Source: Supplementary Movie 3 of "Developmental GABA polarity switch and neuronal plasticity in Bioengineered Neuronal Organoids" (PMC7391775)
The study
The authors grow human induced pluripotent stem cells in a collagen I hydrogel and direct them with small molecules and growth factors to form neural tissue containing neurons and glia. They use calcium imaging and electrical recordings to test how neuronal network activity develops with culture age.

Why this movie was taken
It is an overview of calcium activity in one whole organoid ("BENO 2") on day 36 of differentiation, within what the authors call the intermediate stage (days 25 to 40). The organoid was loaded with the calcium dye Fluo-8-AM (green, brighter when calcium rises) and filmed on a confocal microscope, with continuous perfusion of artificial cerebrospinal fluid at 37 °C. The text cites it for spontaneous activity; no drug or electrical stimulation is mentioned for it. Single panel. The printed clock runs from 232.79 to 356.24 s, about 0.5 s per distinct frame; many frames in the file are repeats. Scale bar 100 µm. Which of the two stem cell lines was used is not stated.

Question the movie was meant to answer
Does calcium change over time in the organoid, where, and how are any changes in different regions related in time?

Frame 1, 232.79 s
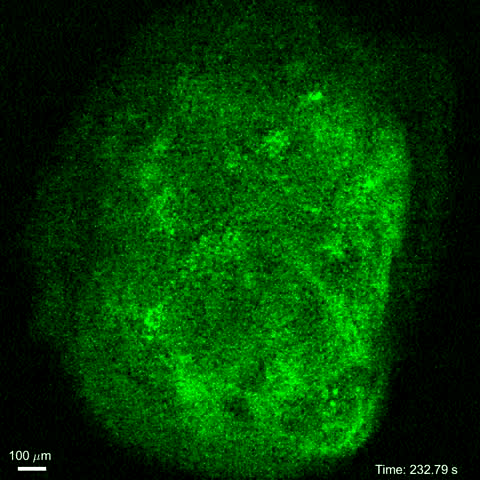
This organoid is a piece of human neural tissue about 1.3 mm across and at least 1.6 mm long, grown from pluripotent stem cells in collagen and containing neurons and glia. By day 36 its young neurons should be excitable and wiring up. When such a neuron fires, voltage-gated channels, and some transmitter receptors, admit calcium; pumps and exchangers then clear it over hundreds of milliseconds to seconds. Fluo-8 reports that rise, though at about 0.5 s per frame it merges individual spikes into one transient. Glia and progenitors also take up the dye and can produce slower, store-released calcium signals, so brightness alone does not identify the cell type.

With no stimulus mentioned, the movie tests what the tissue does by itself: whether cells flicker independently, as local clusters, or together, which would imply synaptic or gap-junction coupling.

At this moment dye signal is present through much of the tissue but uneven, strongest along one flank and the end nearest the scale bar, with small bright patches, probably cell groups, elsewhere. A compact spot near the opposite end could be an active cluster caught with raised calcium, or simply dye-rich cells. A single frame mixes resting calcium with dye loading, cell density and focal depth, so activity cannot yet be judged.

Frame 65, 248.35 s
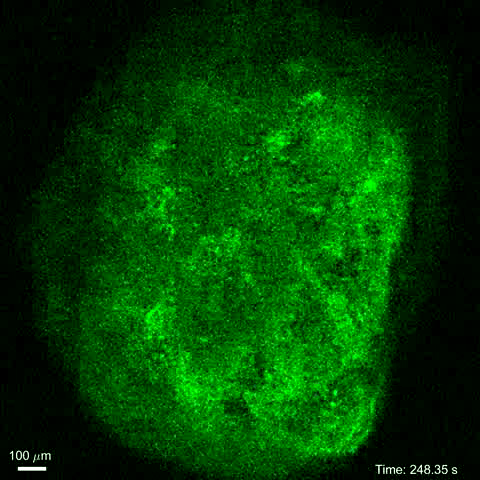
Over these 15.6 s the organoid stays at its calcium baseline, with no clear transient in any region and no tissue-wide rise. The same flank, end region and cell patches remain brightest, and their small fluctuations are no larger than the frame-to-frame noise. The compact spot near the end away from the scale bar also stays bright throughout. Because a single neuronal transient should decay within seconds, this makes dye-rich cells or steadily raised calcium more likely there than a brief firing event.

The tissue may therefore be between network events: in other developing neural cultures, synchronized bursts are often separated by many seconds of silence, during which pumps and exchangers hold calcium low. That is only a guess here. Sparse spikes in single neurons could be lost in the noise of this whole-organoid view, and short events could fall between the moments compared, so a lack of visible transients does not mean the neurons are silent.

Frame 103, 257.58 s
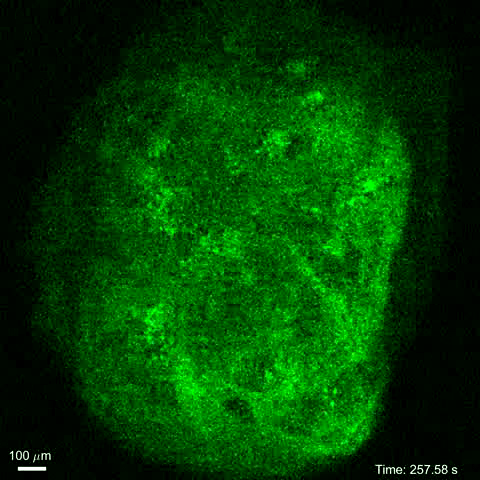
The organoid remains at its calcium baseline for another 9 s: no region rises and decays above the flicker, and no wave crosses the tissue. A tissue-wide rise lasting more than about two seconds should have stood out, so at this age any large synchronized events are either separated by at least tens of seconds or not occurring here. Brief or single-cell firing could still be hidden in the noise.

The steady pattern supports reading most of the brightness as dye loading, cell density and focus rather than firing. The compact spot far from the scale bar has now held its signal for about 25 s, too long for one ordinary neuronal transient. A narrow oblique band joining the interior to the bright flank also persists, its slight changes in clarity no larger than noise. It may be aligned processes or a densely packed cell layer, but it shows no calcium signal travelling along it.

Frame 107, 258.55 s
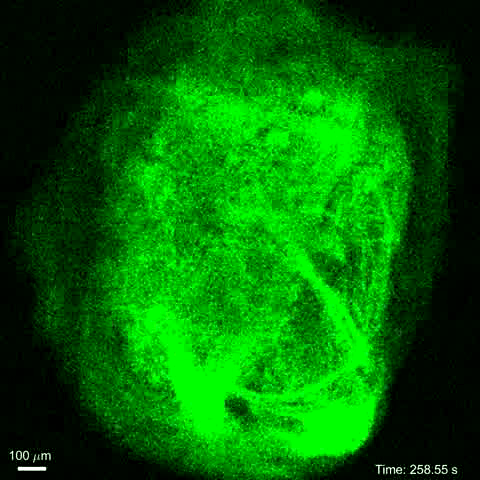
The organoid's network has just fired a large, spontaneous, synchronized burst. From 258.07 s, and within about 0.5 s, calcium jumps from baseline across most of the tissue, most strongly in two masses at the end near the scale bar; unclipped cells reach about 1.7 times their resting signal. The dim margin opposite the bright flank also rises, by about a third, so its faintly labelled cells take part too. Cells and gaps stay in place, so this is not a focus shift.

The far half brightens one frame after the near half, but the first rise starts mid-tissue and grows toward the scale-bar end, as expected if a line-by-line scan from the far end caught the onset mid-frame. The origin is therefore unproven. Recruiting over a millimetre this quickly is far too fast for glial calcium waves, which spread at about 10 to 20 micrometres per second in cultured astrocytes (PMC5640625). It fits action potentials travelling along axons, probably amplified by recurrent synapses. In neonatal hippocampus such bursts, called giant depolarizing potentials, use glutamate together with GABA that is still depolarizing (PMC5572250); this movie cannot tell which transmitter acts here.

The oblique band and strands bridging the bright masses also light up, probably active axon bundles or aligned cells. The band and the compact spot thus respond, beyond their steady dye signal.

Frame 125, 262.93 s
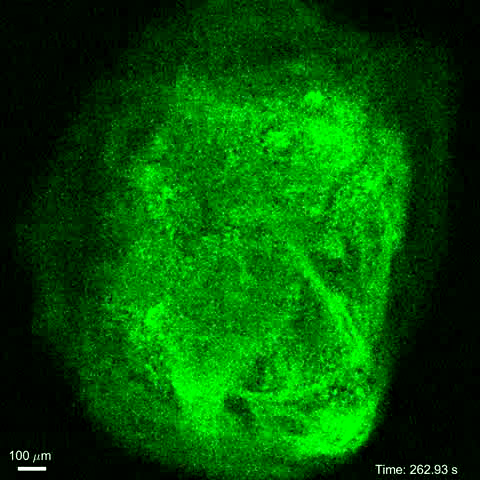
The burst has ended, and the neurons are clearing the calcium it let in. Over 4.4 s the signal falls progressively across the tissue, with no second rise and no travelling edge, so the regions recover largely together, as they fired. The two masses near the scale bar fade from solid brightness to visible texture, and the strand between them and the oblique band dim in place. Those masses were clipped at full brightness early on, so their decay cannot be compared fairly with the rest.

Firing probably stopped through synaptic depression and calcium-activated potassium currents, leaving membrane pumps, sodium-calcium exchange and uptake into the endoplasmic reticulum and mitochondria to lower calcium. The seconds-long tail may reflect a heavy spike load, calcium buffering by the dye itself, or some continued unsynchronized firing; a slower glial contribution is also possible. An event this prolonged would hardly have been missed during the earlier quiet, which strengthens the view that the network was then silent at this scale.

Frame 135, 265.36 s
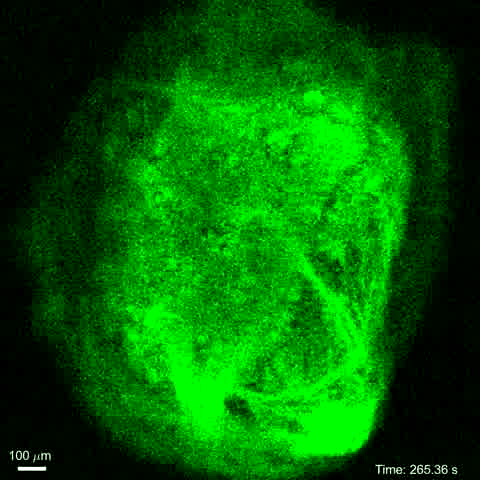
The network has fired a second spontaneous burst, about 6.8 s after the first. Calcium was still drifting down until about 264.4 s. At 264.87 s it rose in the corner mass at the scale-bar end on the bright-flank side, and at the same time, less strongly, in the mass beside the dark gap and the strand between them. Half a second later most of the tissue had joined, including the oblique band. The dim margin opposite the bright flank rises again by a modest amount, so those cells are probably faintly loaded or out of focus rather than disconnected.

The first rise begins below a nearly straight line that crosses both masses at the same level, as expected if a line-by-line scan caught a shared onset mid-frame. The corner had gone further toward its peak than the gap mass, but it started brighter and was clipped, so no lead is shown here.

Unclipped cells reach about 1.6 times their resting signal, slightly less than in the first burst, from a baseline still raised by about a quarter. Repeated recruitment of the same regions supports a stable, coupled circuit. Bursts can evidently follow within seconds, not only after tens of seconds of silence. Probably synapses recovered from depression while residual excitation kept the neurons near threshold.

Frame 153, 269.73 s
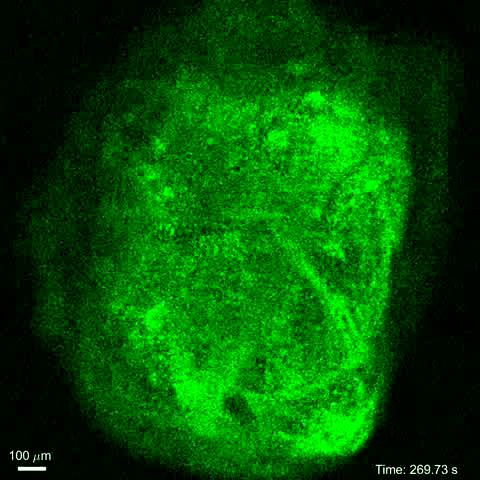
The second burst is over, and the neurons are again clearing calcium. The signal falls gradually across the active tissue for 4.4 s, with no rebound and no front of recovery crossing it. This closely resembles the decline after the first burst, as expected if the same cells relied on the same pumps, exchangers and internal stores.

The mass beside the dark gap loses its solid brightness by about 268 s, whereas the corner mass still has a saturated core. The corner cells may clear calcium more slowly, but they also started brighter and were clipped, so this does not show slower kinetics. The strand between the masses fades almost into its surroundings, so much of its earlier brightness was activity. The oblique band stays distinct, in keeping with its steady dye signal at rest.

No third burst has followed yet, but less time has passed than the previous 6.8 s gap, so a regular rhythm cannot be judged.

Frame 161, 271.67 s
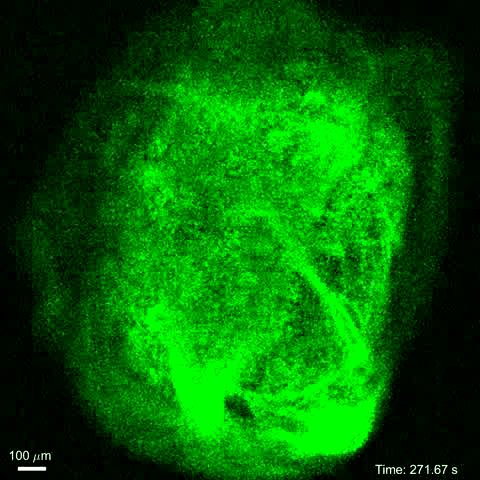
The network has fired a third burst, about 6.3 s after the second, close to the previous 6.8 s gap. Two similar intervals suggest an intrinsic cycle, probably recurrent excitation that exhausts itself through synaptic depression and potassium currents and restarts as both recover. Two gaps cannot establish a rhythm.

Calcium kept drifting down until 270.7 s. At 271.19 s only the corner mass and the tissue at the extreme scale-bar end had begun to rise, while most of the mass beside the dark gap and the oblique band stayed low. Half a second later these, the strand between the masses and much of the far half had joined, with a modest rise in the dim margin opposite the bright flank.

Here the corner starts rising while the gap mass at the same level is still flat, and only the lowest edge of the gap mass follows before the frame ends. Scan position alone does not explain that. If one scan fills the half-second frame interval, the corner leads by only a few hundredths of a second, a plausible delay for axons and a few synapses. The weak rise makes this tentative evidence for an initiating or especially excitable site. The residual calcium signal at onset suggests that full calcium clearance is not required before the next burst.

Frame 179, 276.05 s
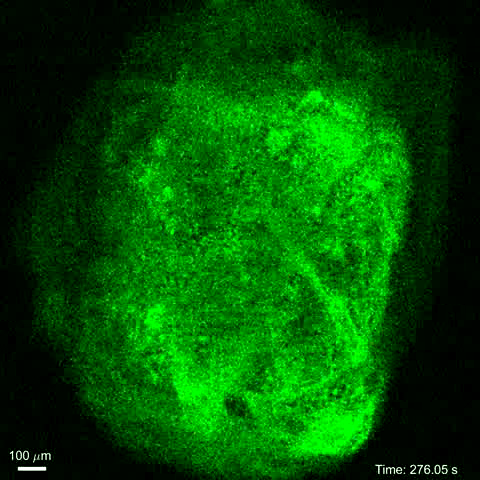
The third burst has ended and the neurons are clearing their calcium again, without a rebound or a new rise. The signal drops only slightly by 272.65 s, then falls steadily across the active tissue. Firing may have continued briefly after the onset, or a large calcium load may simply take time to clear. The decline resembles the previous two, so the circuit probably terminates each burst and restores calcium in much the same way.

The mass beside the dark gap loses its solid brightness by about 274 s, ahead of the corner mass, as before, though clipping still prevents comparing their rates. The strand from that gap toward the oblique band fades gradually. The band's inner end also sinks almost into its surroundings while the part nearer the flank stays distinct, so its visibility depends on activity more at the inner end.

About 4.9 s have passed since onset. If the roughly 6.5 s spacing reflects a real cycle, another burst should come near 277.7 s.

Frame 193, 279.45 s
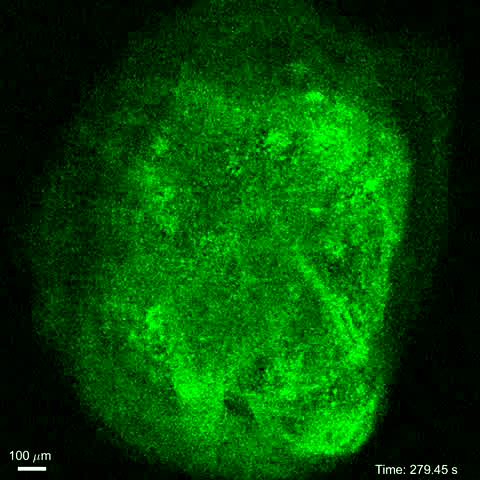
The network has stayed silent past the point where a fourth burst was due, and its neurons are still clearing calcium. By 279.45 s about 8.3 s have passed since the third burst began, with no new rise anywhere, so the 6.3 to 6.8 s spacing suggested earlier is not a fixed cycle. The three bursts may instead form a cluster, with slower fatigue building over them, perhaps through deeper synaptic depression, sodium-pump hyperpolarization or calcium-activated potassium currents. The next burst may also simply be late, since burst timing in other young networks is often irregular.

The decline is now slow and shared across the active tissue. The corner mass changes most clearly, losing its saturated core and becoming textured, so its cells were still shedding calcium well after the burst. The strand from the dark gap toward the oblique band fades further, while the band's outer part persists, in keeping with its steady dye signal.

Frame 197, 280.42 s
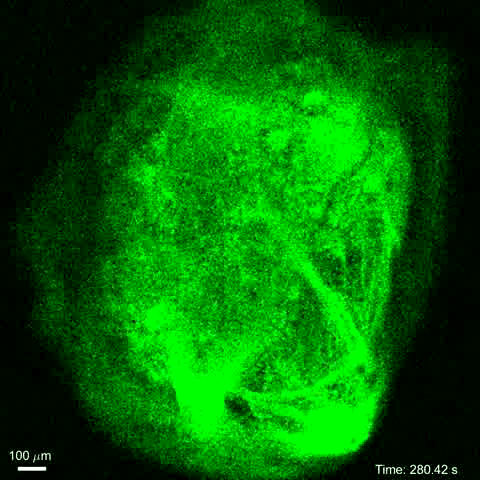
The network has fired a fourth burst, first seen at 279.94 s, about 8.7 s after the third. It was late rather than absent, which weakens the earlier idea that three bursts formed a closed cluster. The spacing looks irregular, as expected if each burst is triggered by chance firing once synapses and excitability have recovered enough.

Both masses near the scale bar, the strand between them and the oblique band gain calcium together. Half a second later most of the far half joins, with a modest rise in the dim margin opposite the bright flank. As in the first burst, the rise begins mid-tissue and grows toward the scale-bar end, so the scan probably caught the onset before reaching either mass. A corner lead of a few hundredths of a second, as suggested in the third burst, could not show here, and the near-before-far order need not be real.

Fine parallel strands along the bright flank now stand out too, probably axon bundles or aligned processes carrying the activity. The masses are clipped, but unclipped cells reach about 1.6 times their resting signal, the same as in the previous two bursts. The longer rest thus lets calcium rise further from a lower start, without a higher peak.

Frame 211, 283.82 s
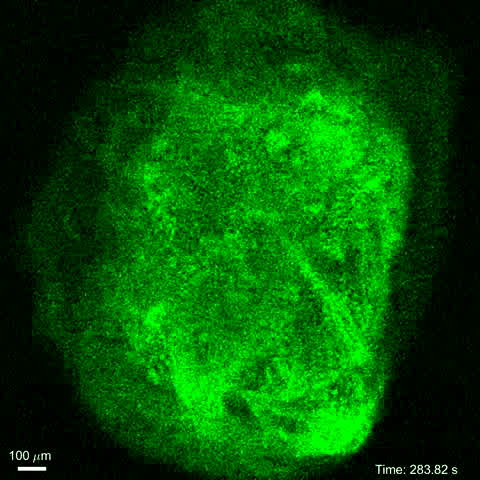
The fourth burst has ended and the neurons are clearing its calcium, with no new rise in the 3.9 s since onset. The signal changes little until 280.91 s, falls most visibly by about 282.4 s, then declines more slowly. This fits brief continued firing followed by pumps and exchangers working fastest while calcium is high. Unclipped cells lose half of their rise above rest in about 3.4 s, compared with about 3.9 s after the second and third bursts and 4.9 s after the first, so recovery is no slower with repetition.

The mass beside the dark gap loses its solid core about 2 s after onset, much as in the second burst and only slightly sooner than in the third. The corner mass keeps a partly saturated core, to about the same extent as it did 3.9 s after the second burst began. The longer rest therefore changed the clearance of these masses little. The slightly quicker recovery elsewhere may reflect less residual calcium at the start.

The strand from the gap and the fine flank strands blur into their surroundings while the oblique band persists, so the flank strands' earlier clarity was partly activity.

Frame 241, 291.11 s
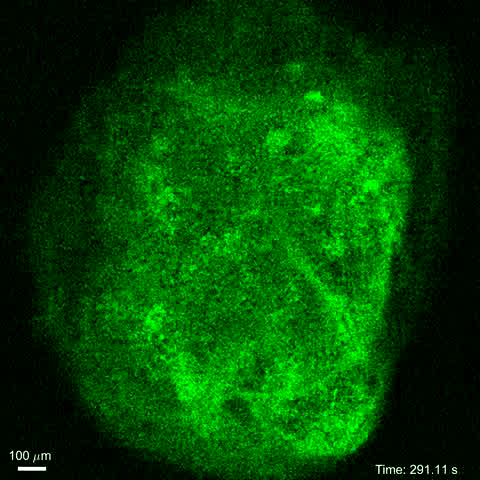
The network stays silent while its neurons slowly finish clearing calcium from the fourth burst. No region rises again, so at least 11.2 s have passed since that onset, the longest pause since bursting began. The intervals now run about 6.8, 6.3, 8.7 and more than 11 s. This could mean that fatigue is building up, for example through sodium-pump hyperpolarization or incomplete refilling of synaptic vesicles, but irregular chance triggering fits equally well.

The corner mass changes most, losing its remaining solid core over several seconds and ending as dim texture, while the mass beside the dark gap and the strand from it also fade. The compact spot at the far end drains too, but slowly, and is still about 30% above its level before the first burst when the tissue as a whole is about 10% above. Its cells therefore either clear calcium slowly or keep firing in an unsynchronized way. So long a tail elsewhere probably reflects slow release of calcium that mitochondria took up during the burst, or scattered firing. Bleaching alone is unlikely, because the fall slows as the signal nears its starting level. The oblique band dims too but remains traceable, leaving mostly its resting dye signal.

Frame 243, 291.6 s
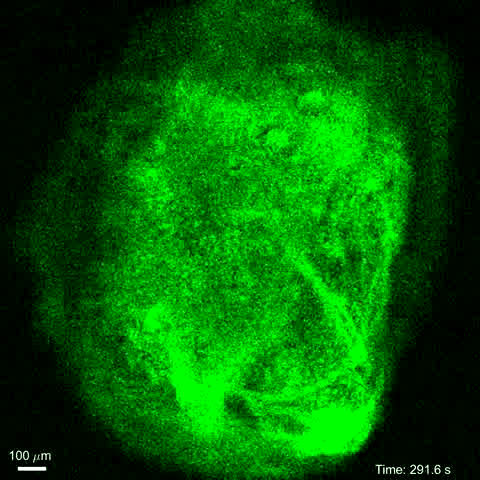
The network has fired a fifth burst, at 291.6 s, about 11.7 s after the fourth. This time calcium rises in the near and far halves within one frame: both masses near the scale bar, the oblique band, the flank and the far cell groups all brighten together, with a small rise in the dim margin opposite the bright flank. The near-before-far order in earlier bursts was therefore probably where the scan caught the onset, not a fixed direction of spread. If one end did lead, activity crossed about 1 mm within roughly 0.5 s, in keeping with axonal conduction and fast synapses.

This burst is the weakest so far: unclipped cells reach about 1.5 times their resting signal, against 1.6 to 1.7 before, and the mass beside the dark gap saturates only partly. Fewer spikes per cell, or less residual calcium to build on, could explain this. The strands from the dark gap and the flank strands reappear and converge with the oblique band, probably as axon tracts linking the masses.

The intervals are now about 6.8, 6.3, 8.7 and 11.7 s. This lengthening favours slow fatigue, perhaps sodium-pump hyperpolarization or slower vesicle recovery, though four gaps cannot exclude chance. The same regions are still recruited, so any fatigue delays or weakens bursts without preventing spread.

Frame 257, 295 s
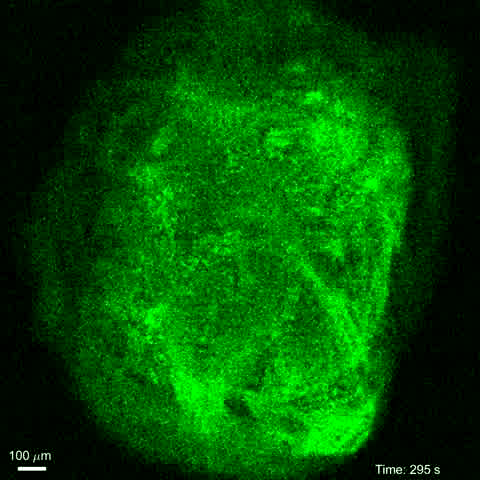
The fifth burst has ended, and the neurons are already clearing its calcium. The signal falls visibly within about 0.5 s of its first appearance, drops most by about 293.5 s, then declines more slowly, with no rebound or travelling edge. Firing therefore probably stopped soon after onset, and clearance slowed as calcium approached rest.

The mass beside the dark gap loses most of its solid core within about 1 s of onset, compared with roughly 2 s in the second to fourth bursts, and the corner mass is textured by 295 s. This goes with the burst's lower peak in unclipped cells. A smaller spike load is the simplest reading, since the fourth burst had also followed a longer rest yet showed little such shortening; lower residual calcium at the start may add to it.

Across the far interior, the diffuse signal fades while rounded cell groups and the compact spot remain distinct. Much of the burst signal there probably came from fine neurites and out-of-focus neurons. The compact spot is more than dye-bright: it had risen to about 1.6 times its level before the first burst and is draining slowly. The strand from the gap fades again.

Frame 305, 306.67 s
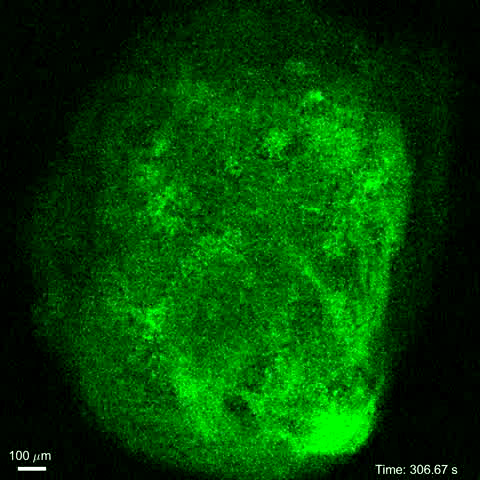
After a long silence, neurons in the corner mass have fired ahead of the rest of the network. Until about 306.2 s calcium kept draining everywhere, and the corner itself faded to dim texture. By 306.67 s the corner's core is saturated and has made most of its rise. The lower part of the mass beside the dark gap has only begun to rise, reaching about a quarter of the corner's increase, while its upper part, the oblique band and the far half have not moved.

The gap mass extends to the same level, so a line scan catching a simultaneous onset should have brightened both alike. The rise also starts at a later scan level with distance from the corner, first in the corner, then between the masses, then in the gap mass. This strengthens the corner as a local initiating site. It probably holds especially excitable or densely interconnected neurons that ignite before recruiting others, and recruitment of the neighbouring mass appears to be under way, with a delay of only a few hundredths of a second if one scan fills the frame interval.

The pause, about 15 s since the fifth onset, again exceeds the last, favouring slow fatigue. The corner's signal after this low baseline also confirms a genuine calcium rise rather than leftover load.

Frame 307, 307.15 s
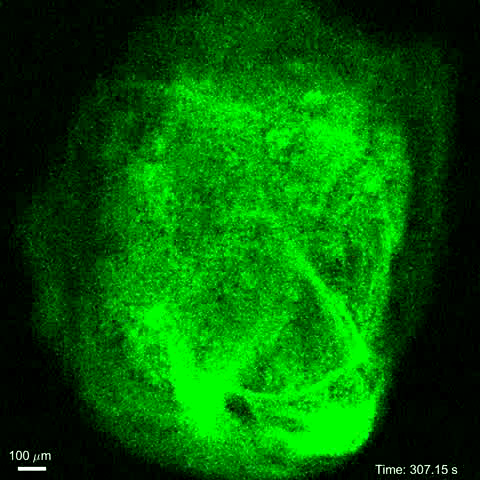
The corner's early firing has become the sixth network burst. Within one frame, about 0.5 s, calcium jumps across the mass beside the dark gap, the oblique band, the bridging strands and most of the far half, with a modest rise in the dim margin opposite the bright flank. The corner cells thus ignited first and probably drove the rest through axons and recurrent synapses, although a shared hidden trigger out of focus is possible.

Most of the far tissue has already made most of its rise, though its outermost part is still climbing, while the near half is at its full level. If the scan runs line by line from the far end, those far cells were recruited by the time this frame began, so the corner's lead over them may be only 0.1 to 0.2 s over more than 1 mm. That suits axonal conduction with several synaptic relays. Unclipped cells again reach about 1.6 times their resting signal, so the network has regained the size lost in the fifth burst.

The gaps now run about 6.8, 6.3, 8.7, 11.7 and 15 s, further favouring slow fatigue of initiation. Spread remains intact: the strands from the dark gap and the oblique band again converge at the flank, consistent with the same tracts being reused.

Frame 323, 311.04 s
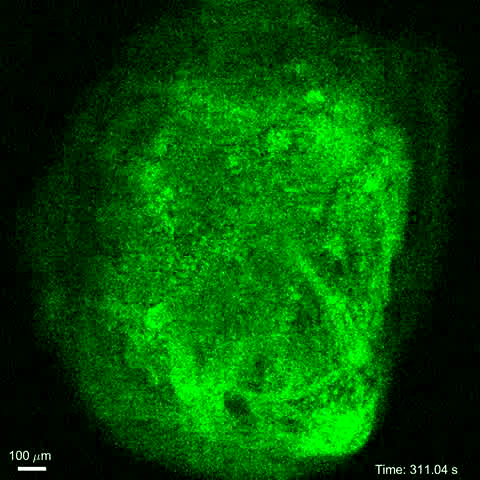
The sixth burst has ended and the neurons are clearing its calcium, with no rebound or travelling edge in the 3.9 s since the whole network lit up. The signal is already falling by 308.12 s and declines across the active tissue together, so firing probably stopped soon after recruitment, as before. Unclipped cells lose half of their rise above rest in about 3 s, compared with nearly 5 s after the first burst. Repetition has therefore not slowed clearance, which argues against exhausted pumps or a growing calcium burden.

The mass beside the dark gap loses its solid core about 1.5 to 2 s after the network lit up, later than in the weaker fifth burst and much as in the earlier ones despite the longest rest. Saturation thus follows burst size more than preceding rest. The corner mass still has a bright core at 311.04 s, over 4 s after it ignited.

The diffuse arm running from the gap mass into the interior fades largely within about 1.5 s. If it consists of neurites, their high surface-to-volume ratio would speed clearance, but it also started dimmer. The oblique band persists.

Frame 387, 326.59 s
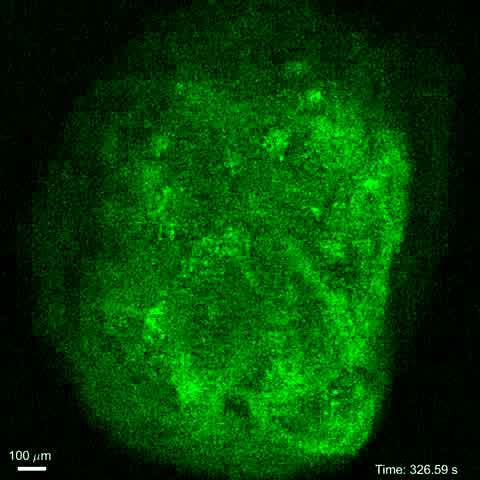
The network has now been silent for about 19.5 s since the sixth burst, its longest pause since bursting began, while calcium drains back toward rest. A full burst stays visible for over 4 s, so one is unlikely to have been missed. The gaps now run about 6.8, 6.3, 8.7, 11.7, 15 and more than 19 s, further favouring slow fatigue. Because the first burst also followed at least 25 s of silence, the six may form one long cluster that is winding down; light damage from imaging is another possibility.

The corner mass drains most, losing its solid core by about 316 s and ending as dim texture, still slightly above its level before the first burst. The strand from the dark gap to the oblique band fades out, while the band and compact spot persist.

A patch between the gap and the corner looks more distinct from about 321 s, but its own signal keeps falling toward its starting level. It is therefore most simply a group of dye-rich cells unmasked as their active surroundings dim, not a new calcium rise.

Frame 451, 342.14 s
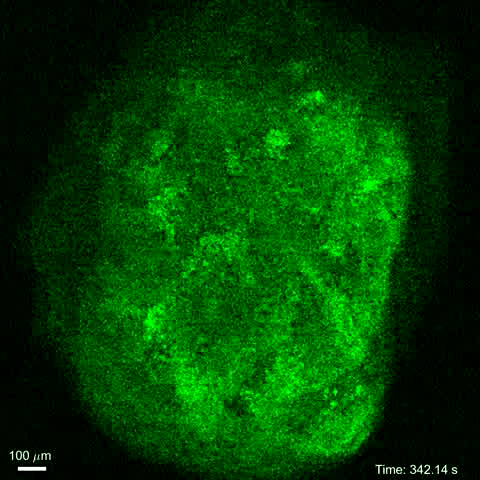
The network stays silent for another 15.6 s, about 35 s after the sixth burst, and its calcium now looks close to the level before the first one. No region rises and decays, and a burst lasting over 4 s would have been seen. The draining that marked earlier pauses has nearly ended: the tissue as a whole is within about 2% of its starting signal, so extrusion probably balances resting calcium entry.

This pause exceeds the 25 s of quiet recorded before the first burst, supporting one long cluster that has wound down. Light damage remains possible, though the lack of a creeping calcium rise argues against gross injury.

The patch between the gap and the corner persists without a transient, as expected for dye-rich cells. Small spots within the corner mass also remain distinct, probably cell bodies standing out from dimmed neurites. The presumed initiating site is thus quiet at this resolution, as expected if bursts fail to ignite rather than fail to spread.

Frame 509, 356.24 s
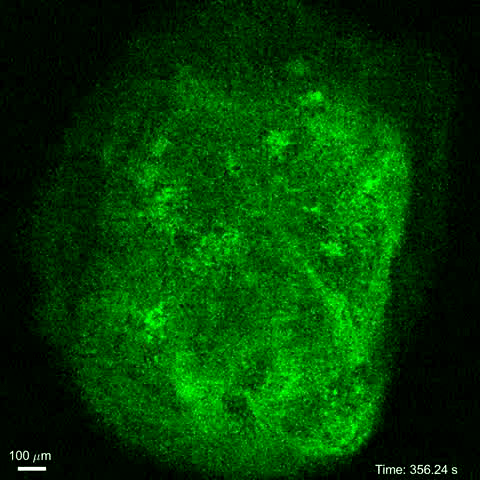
The network stays silent for the remaining 14 s, with calcium at its resting level. No region rises and decays: both masses, the oblique band and the compact spot vary only within the flicker, and the corner mass stays dim with its small spots still distinct. A network burst, visible for over 4 s, would have been seen.

The silence since the sixth burst is now about 49 s, as long as the whole bursting period. That fits one cluster ended by slow fatigue, probably sodium-pump hyperpolarization or lasting synaptic depression. With only one cluster recorded, recurrence cannot be judged, and light damage or dye toxicity remain possible.

Overall, this organoid generates spontaneous calcium bursts that recruit most of the tissue within about 0.5 s, at lengthening intervals, which implies fast neuronal coupling. The corner led clearly in the sixth burst and slightly in the third, while the second started in both near masses together and the other onsets could not test it, so a preferred initiating site is plausible but unproven. Sparse single-cell firing during the silence remains unresolved.

